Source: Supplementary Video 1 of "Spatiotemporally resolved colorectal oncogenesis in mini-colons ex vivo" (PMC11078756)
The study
The authors grow mouse colon organoid cells into a single-layered, tube-shaped epithelium with crypt-like and lumen-like domains, in a hydrogel inside a microfluidic device (a "mini-colon"). The cells carry a Cre recombinase that is switched on by blue light plus doxycycline. Cre alters the cancer genes Apc, Kras and Trp53 (together "AKP"). Activation is tuned so that only a small number of cells (under 0.5%) are mutated.

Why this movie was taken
To follow individual mutated cells early after induction. Green is GFP from a Cre reporter and marks cells that have undergone recombination; unrecombined cells do not make GFP, so they are not seen in the green signal. The movie opens with a title card, then shows a single view on a black background with a clock (h:min) at upper left. Filming lasts about 46 h, starting 24 h after recombination, so the clock appears to count from the start of filming. The frame interval is probably 15 min. No scale bar is visible in the frames checked.

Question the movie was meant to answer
What do individual mutated cells do in the first days after oncogenic recombination?

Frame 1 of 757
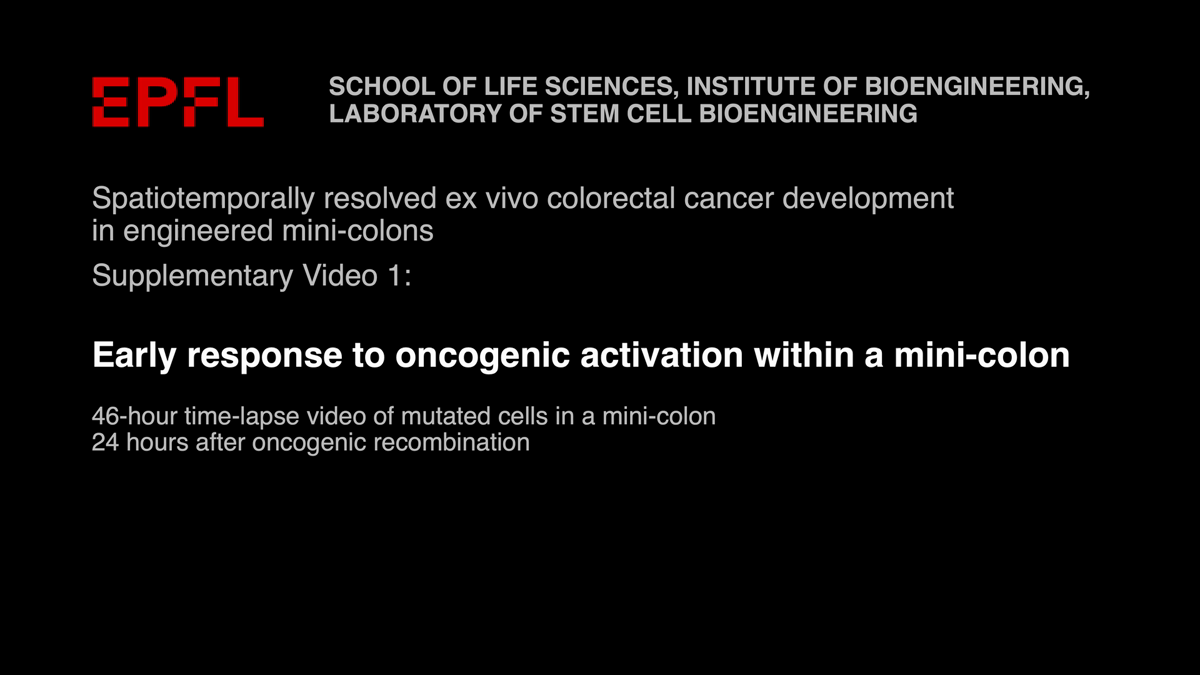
The system is a mini-colon: mouse colon epithelial cells forming a single-layered tube in hydrogel, with crypt-like pockets opening onto a central lumen. In the normal colon, stem cells at the crypt base divide under Wnt signalling, their progeny differentiate as they move toward the lumen, and old cells are shed, so gains and losses balance.

The experiment disturbs that balance in fewer than 0.5% of cells. Blue light plus doxycycline switches on Cre, which alters three genes. From other work, Apc loss stabilises β-catenin and keeps Wnt targets on without the niche signal, oncogenic Kras drives growth signalling through MAPK, and Trp53 loss weakens arrest and death after damage. Cre also switches on GFP, so recombined cells can be followed among dark, unrecombined neighbours. GFP reports recombination itself; it does not prove that all three genes changed in every cell.

No cells are visible yet, only the title card, which states that filming covers 46 hours beginning 24 hours after recombination. By then the alleles should be cut, but leftover normal APC and p53 protein must still decay, so the mutant state is probably only emerging. The open question is whether each cell divides, moves, stays quiet or is expelled.

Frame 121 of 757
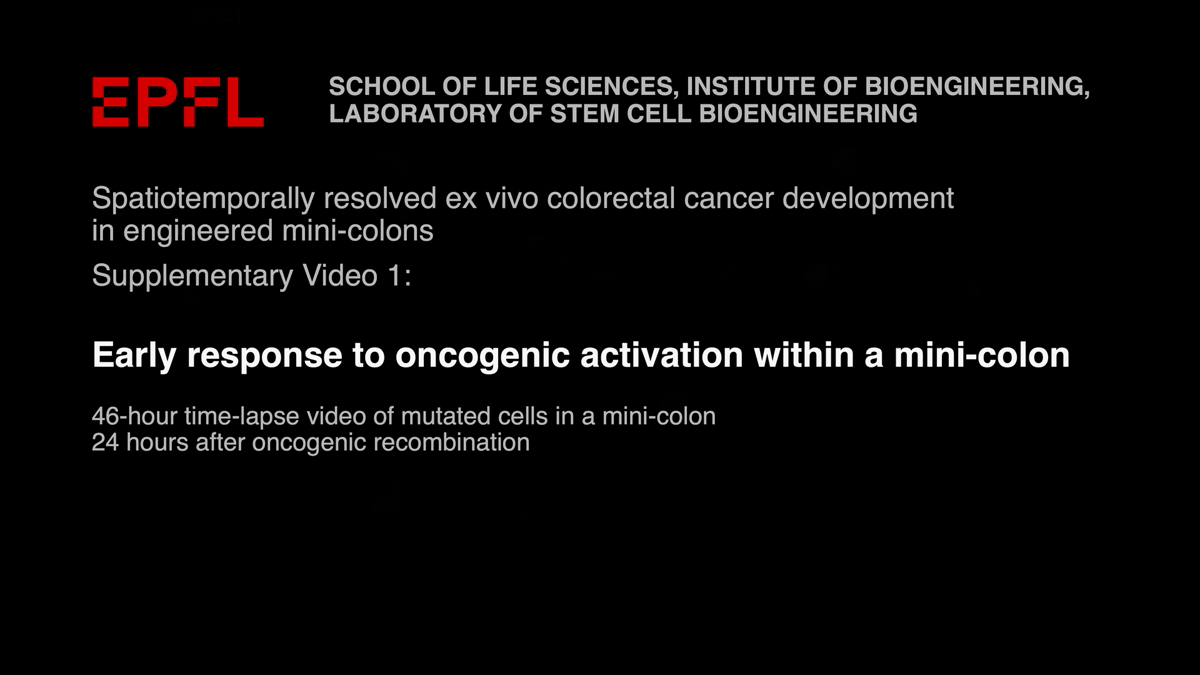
The mini-colon's cells still cannot be read: the title card remains up, and the very faint patches starting to show behind it are probably the first cell images fading in, an editing transition and not GFP switching on. No biological time can be assigned to this interval, so it says nothing yet about division, movement or loss of the recombined cells.

When the recording starts, the first useful reading will be how the GFP-positive cells are spaced. Recombination in under 0.5% of cells should leave mostly isolated cells, each surrounded by unrecombined neighbours that make no GFP. A close pair at the outset could be two sisters from a division during the unfilmed 24 hours, or two cells that recombined separately, and the starting view alone could not tell these apart.

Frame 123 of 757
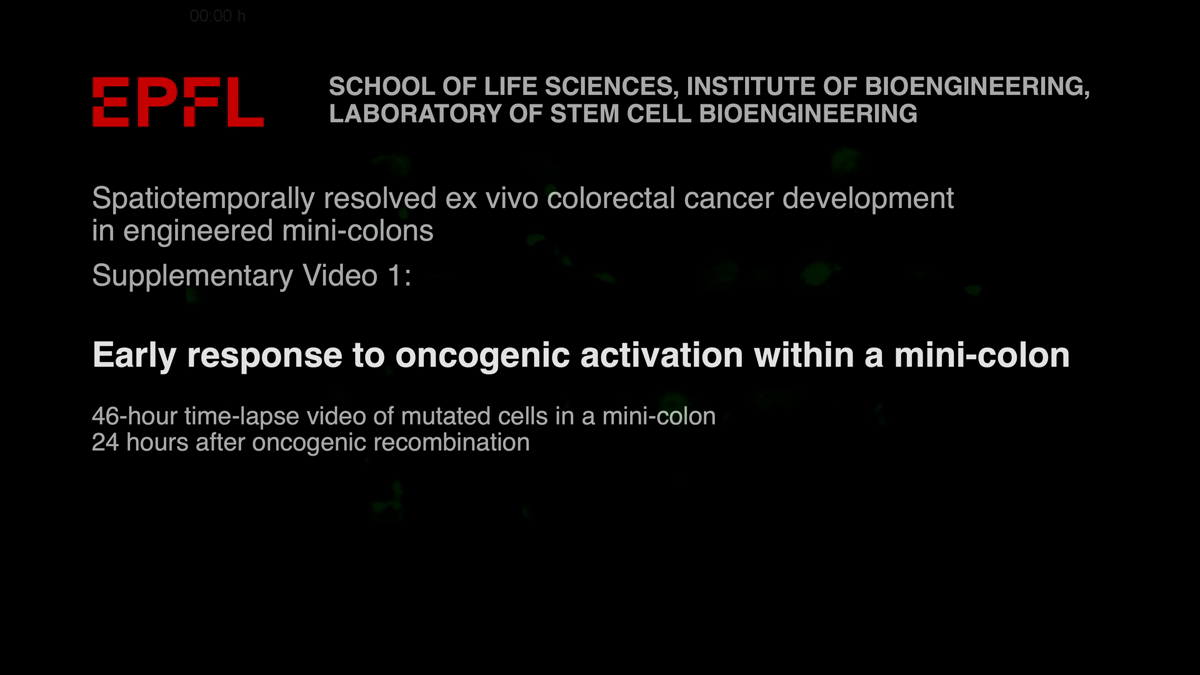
Recombined cells have already made GFP by the start of filming. With the clock reading 00:00 h (about 24 h after recombination), roughly a dozen faint GFP-positive patches lie scattered through an otherwise dark epithelium. This supports the earlier reading that the faint patches were cells. Their brightening is still the title card dissolving into the first image, so it reports no rise in GFP and no elapsed biological time.

The wide spacing fits sparse Cre activation, with most mutated cells starting among unrecombined neighbours. A few patches lie close together near the middle of the tissue, and one at its lower edge looks irregular, so some sites may already hold more than one cell. These could be sisters from a division in the unfilmed day or separate recombinations. Cell outlines and relative brightness are not yet reliable enough to judge cell number or state.

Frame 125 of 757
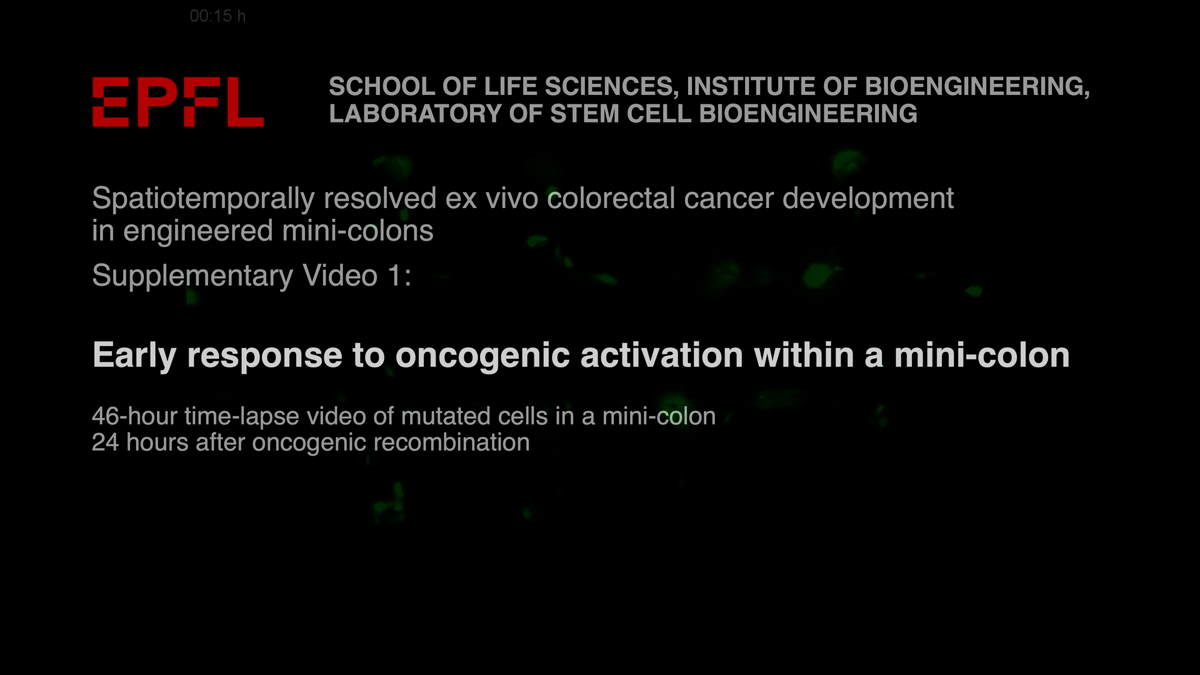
The recombined cells stay in place over the first 15 minutes of filming, as expected for epithelial cells held to their neighbours by junctions. The clock moves from 00:00 to 00:15 h, yet every GFP-positive patch that could be placed before keeps its position, and no division or expulsion can be made out. The interval is short against a cell cycle of many hours, so this stillness does not show that the cells are quiescent. All the patches brighten together as the title card fades, so their GFP content cannot be compared between the two times.

The clearer view shows that the recombined cells differ in outline: some are compact or elongated, while others are broad and diffuse. The diffuse ones may lie out of focus on the curved tube wall, so their outlines are not evidence of different mutant states. The irregular patch at the tissue's lower edge remains the best candidate for a small group, but its cell number is still unresolved.

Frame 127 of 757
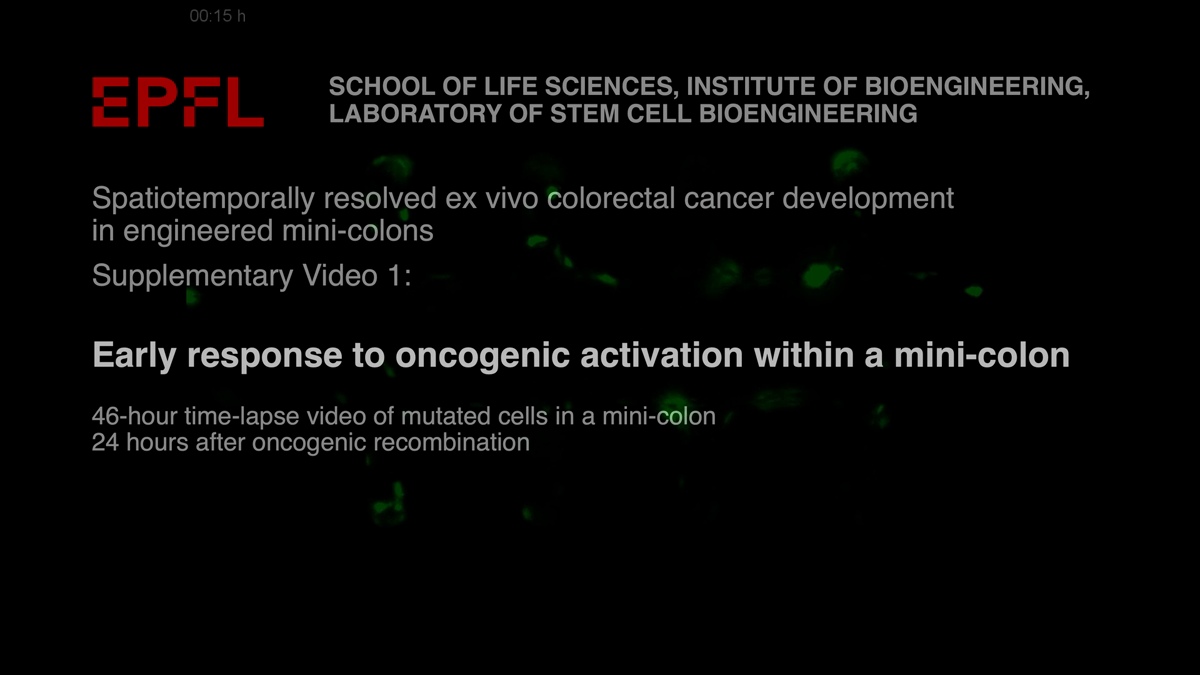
The recombined cells are being shown at the same moment as before: the clock still reads 00:15 h, so no biological time has passed and nothing can be said about division, movement or loss. The GFP-positive cells keep their positions and outlines, and their shared brightening is again the title card fading, not added GFP.

One GFP-positive patch, at the end of the imaged stretch of mini-colon, has an abruptly straight side. No cell junction would be expected to make such an edge, so the cell is probably cut off by the border of the field. This matters for following its fate, because a daughter cell could leave the view, or the cell itself could slip out, and either would look like loss. Cells well inside the field will give safer evidence of expulsion or expansion.

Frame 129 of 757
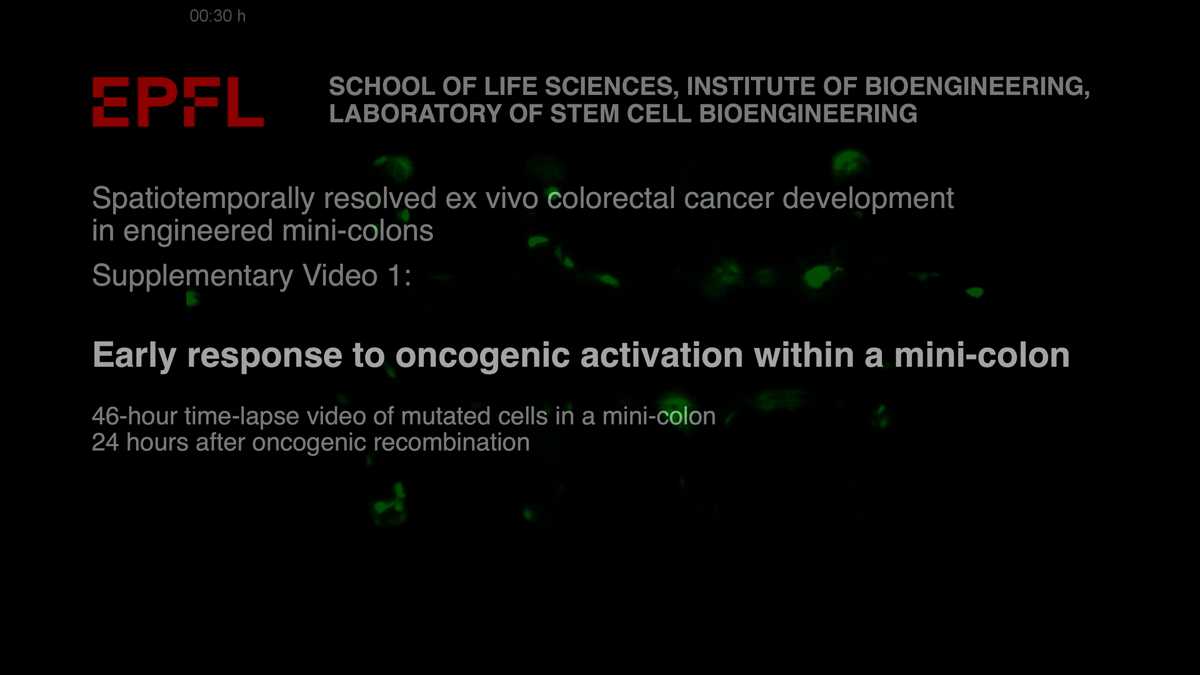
The recombined cells are still holding their places in the epithelium half an hour into filming. As the clock moves from 00:15 to 00:30 h, no GFP-positive cell clearly divides, leaves its site or is expelled. Slight changes in outline are too small to separate from the title card fading, which also accounts for the shared brightening.

The clearer view hints at where the mutated cells sit. Several patches along the two outer sides of the tissue are curved or cupped and fall at roughly regular spacing, so they probably lie at the rounded ends of crypt-like pockets. Others, strung along the middle, probably belong to the lumen-like wall. The irregular group at the lower edge now shows several bright spots within a pocket-like outline, which strengthens the case for more than one cell there. In the normal colon, crypt-base cells persist while luminal cells are shed, so starting position could influence each mutant's fate.

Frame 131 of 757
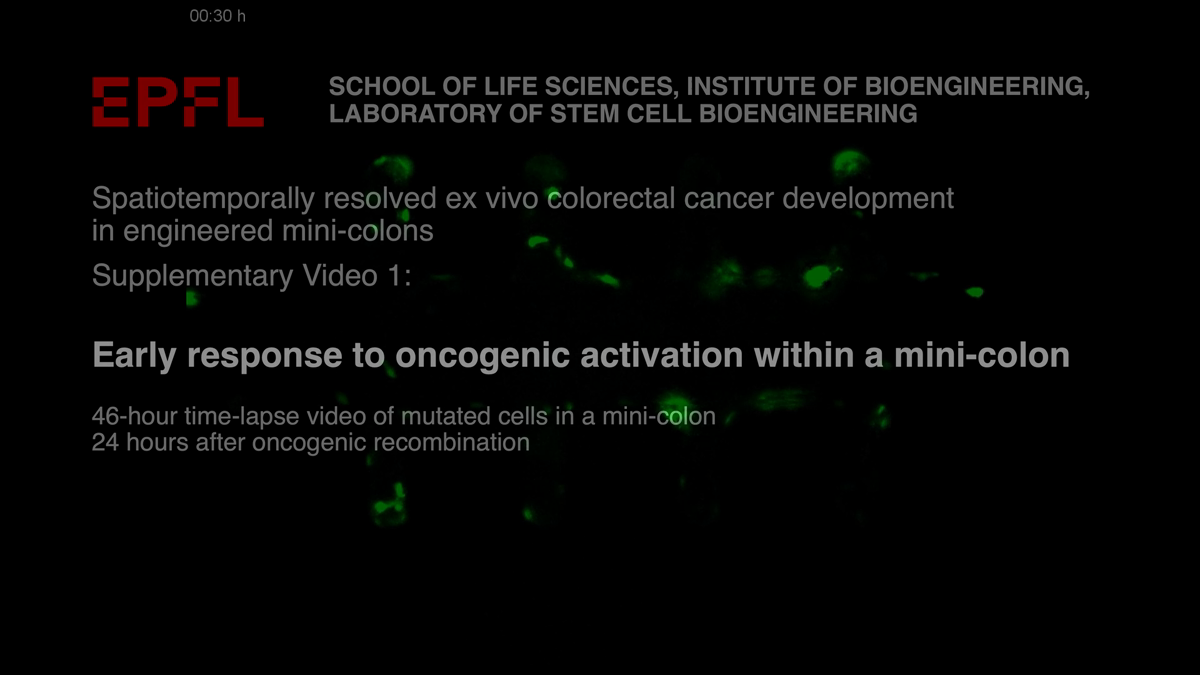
The recombined cells are shown at the same biological moment as before: the clock still reads 00:30 h, and every GFP-positive patch keeps its place and outline. The slight shared brightening is the title card fading, so this interval says nothing about division, movement or loss.

With the card fainter, at least thirty GFP-positive sites can be made out, many of them dim, so the earlier count of roughly a dozen was too low; the extra ones were hidden, not newly recombined. Near the middle of the tissue, three or four of these bodies form a short line along what is probably the mouth of a pocket and the lumen-like wall beside it. They could be descendants of one cell spread along the epithelium or separate recombinations. GFP alone cannot settle this, because every recombined cell carries the same reporter.

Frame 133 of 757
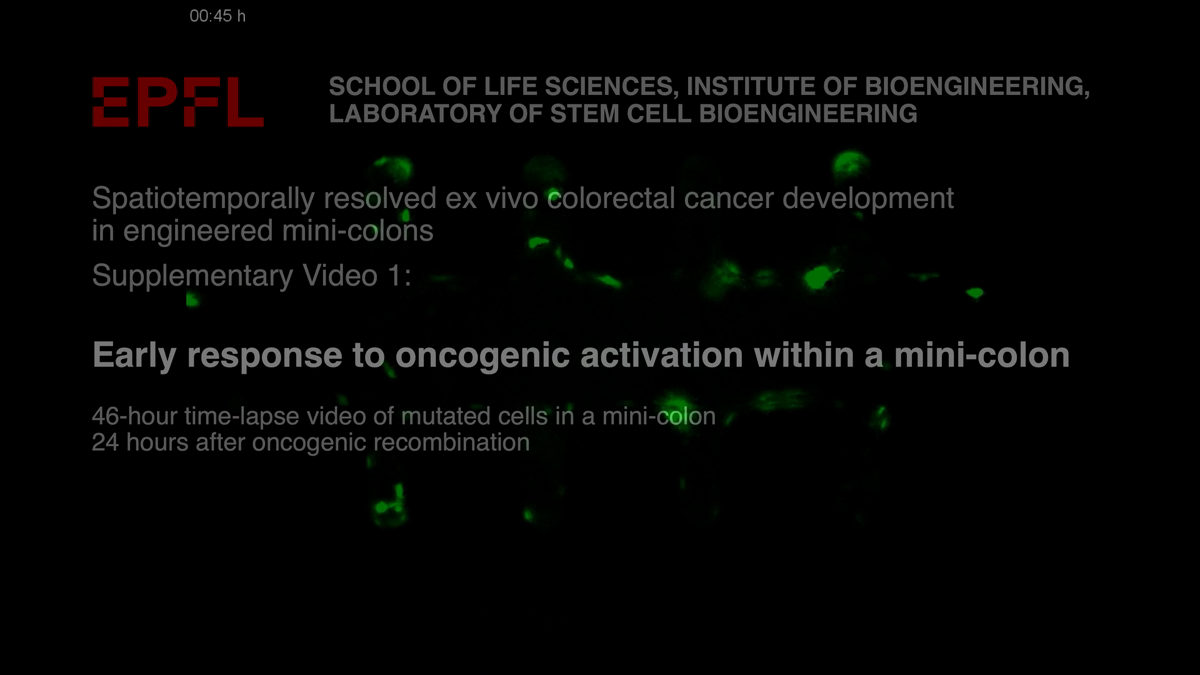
The recombined cells remain seated in the epithelium as the clock moves from 00:30 to 00:45 h, with no clear division, migration or expulsion. Each GFP-positive site can be matched to its earlier position, including the short line along the probable lumen-like wall and the group in the lower pocket. Holding place for 45 minutes suggests that most are still attached in the cell layer, since loose shed cells in the lumen would probably drift or tumble, although dead cells stuck to the wall could also stay put.

The cell cut by the field border looks slightly more wedge-shaped, and a few others differ subtly in outline. Epithelial cells constantly adjust their shape as their cytoskeleton and neighbours pull on them, but a small shift of the tissue or focus could do the same, so these are not yet signs of a mutant response.

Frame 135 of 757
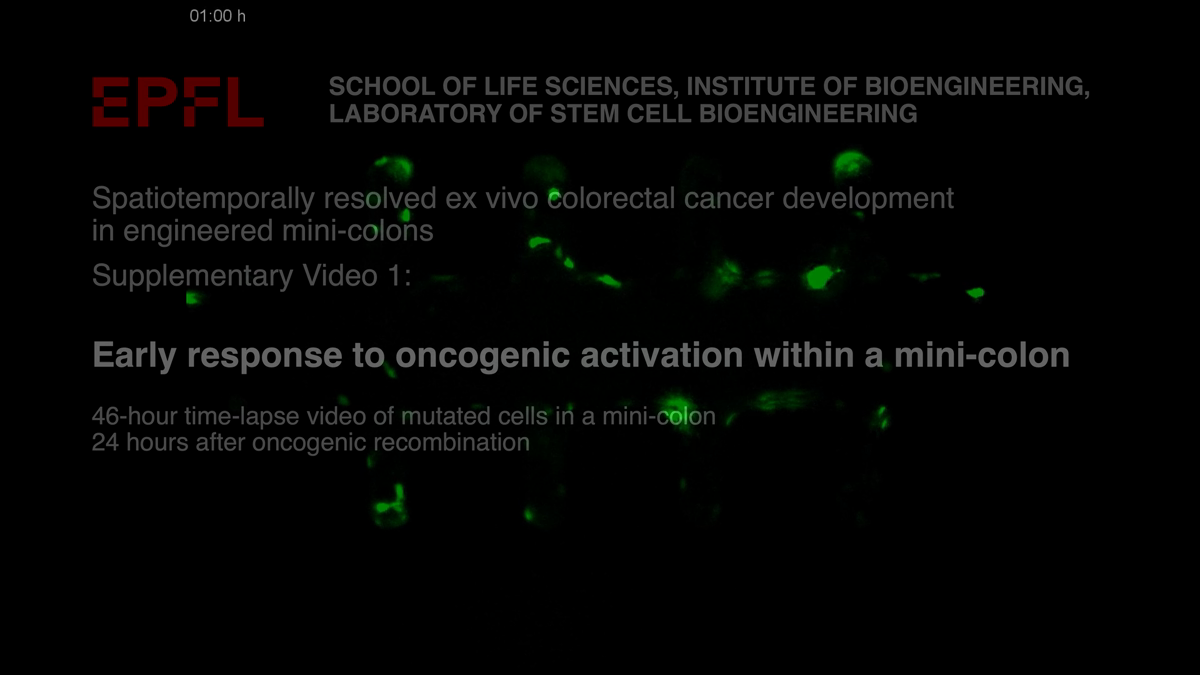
The recombined cells still hold their places as the clock moves from 00:45 to 01:00 h, and none clearly divides, migrates or is expelled. A full hour of stable positions strengthens the view that most are anchored in the epithelium. A dividing cell would usually round up and split within about an hour, so none of the sharply seen cells appears to have completed a division, though the blurred ones could hide one.

The brightest cell or tight group on the probable lumen-like wall keeps a short, thin extension on one side, beside a small dark gap whose outline shifts slightly. The extension could be a membrane process or part of a neighbouring recombined cell, and the gap could be an unlabelled cell or a fluid space. Because the extension does not clearly lengthen, it is not evidence of mutant cell migration. The patch's strong GFP could reflect several overlapping cells as easily as high expression in one.

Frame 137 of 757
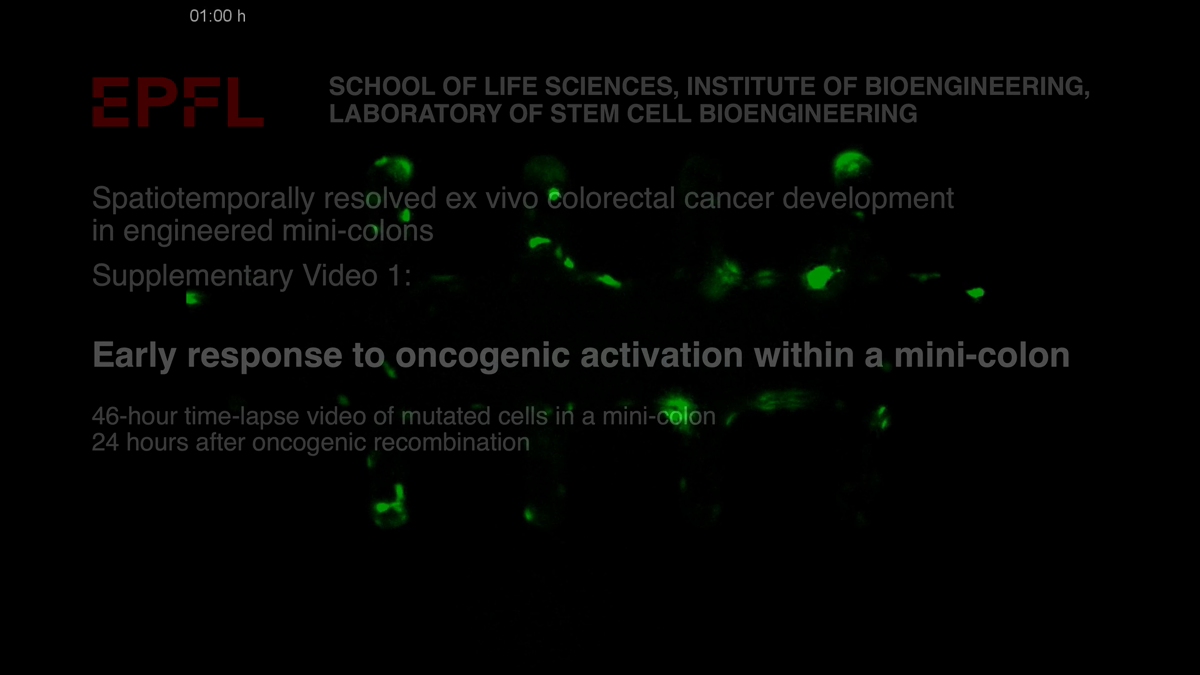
The recombined cells are shown at the same biological moment as before: the clock still reads 01:00 h, and every GFP-positive cell or group keeps its place and outline while only the title card fades. Nothing new can be said about division, movement or loss.

Several pockets also carry a faint, smooth glow that outlines their rounded ends, well below the brightness of the sharp GFP-positive cells. Since unrecombined cells do not make GFP, this glow is probably light from recombined cells above or below the focal plane, or weak autofluorescence of the tissue. Cells that recombined late and hold little GFP are also possible. Only a steady, local brightening once the card has gone would support that last reading, so these dim areas should not yet be counted as mutant cells.

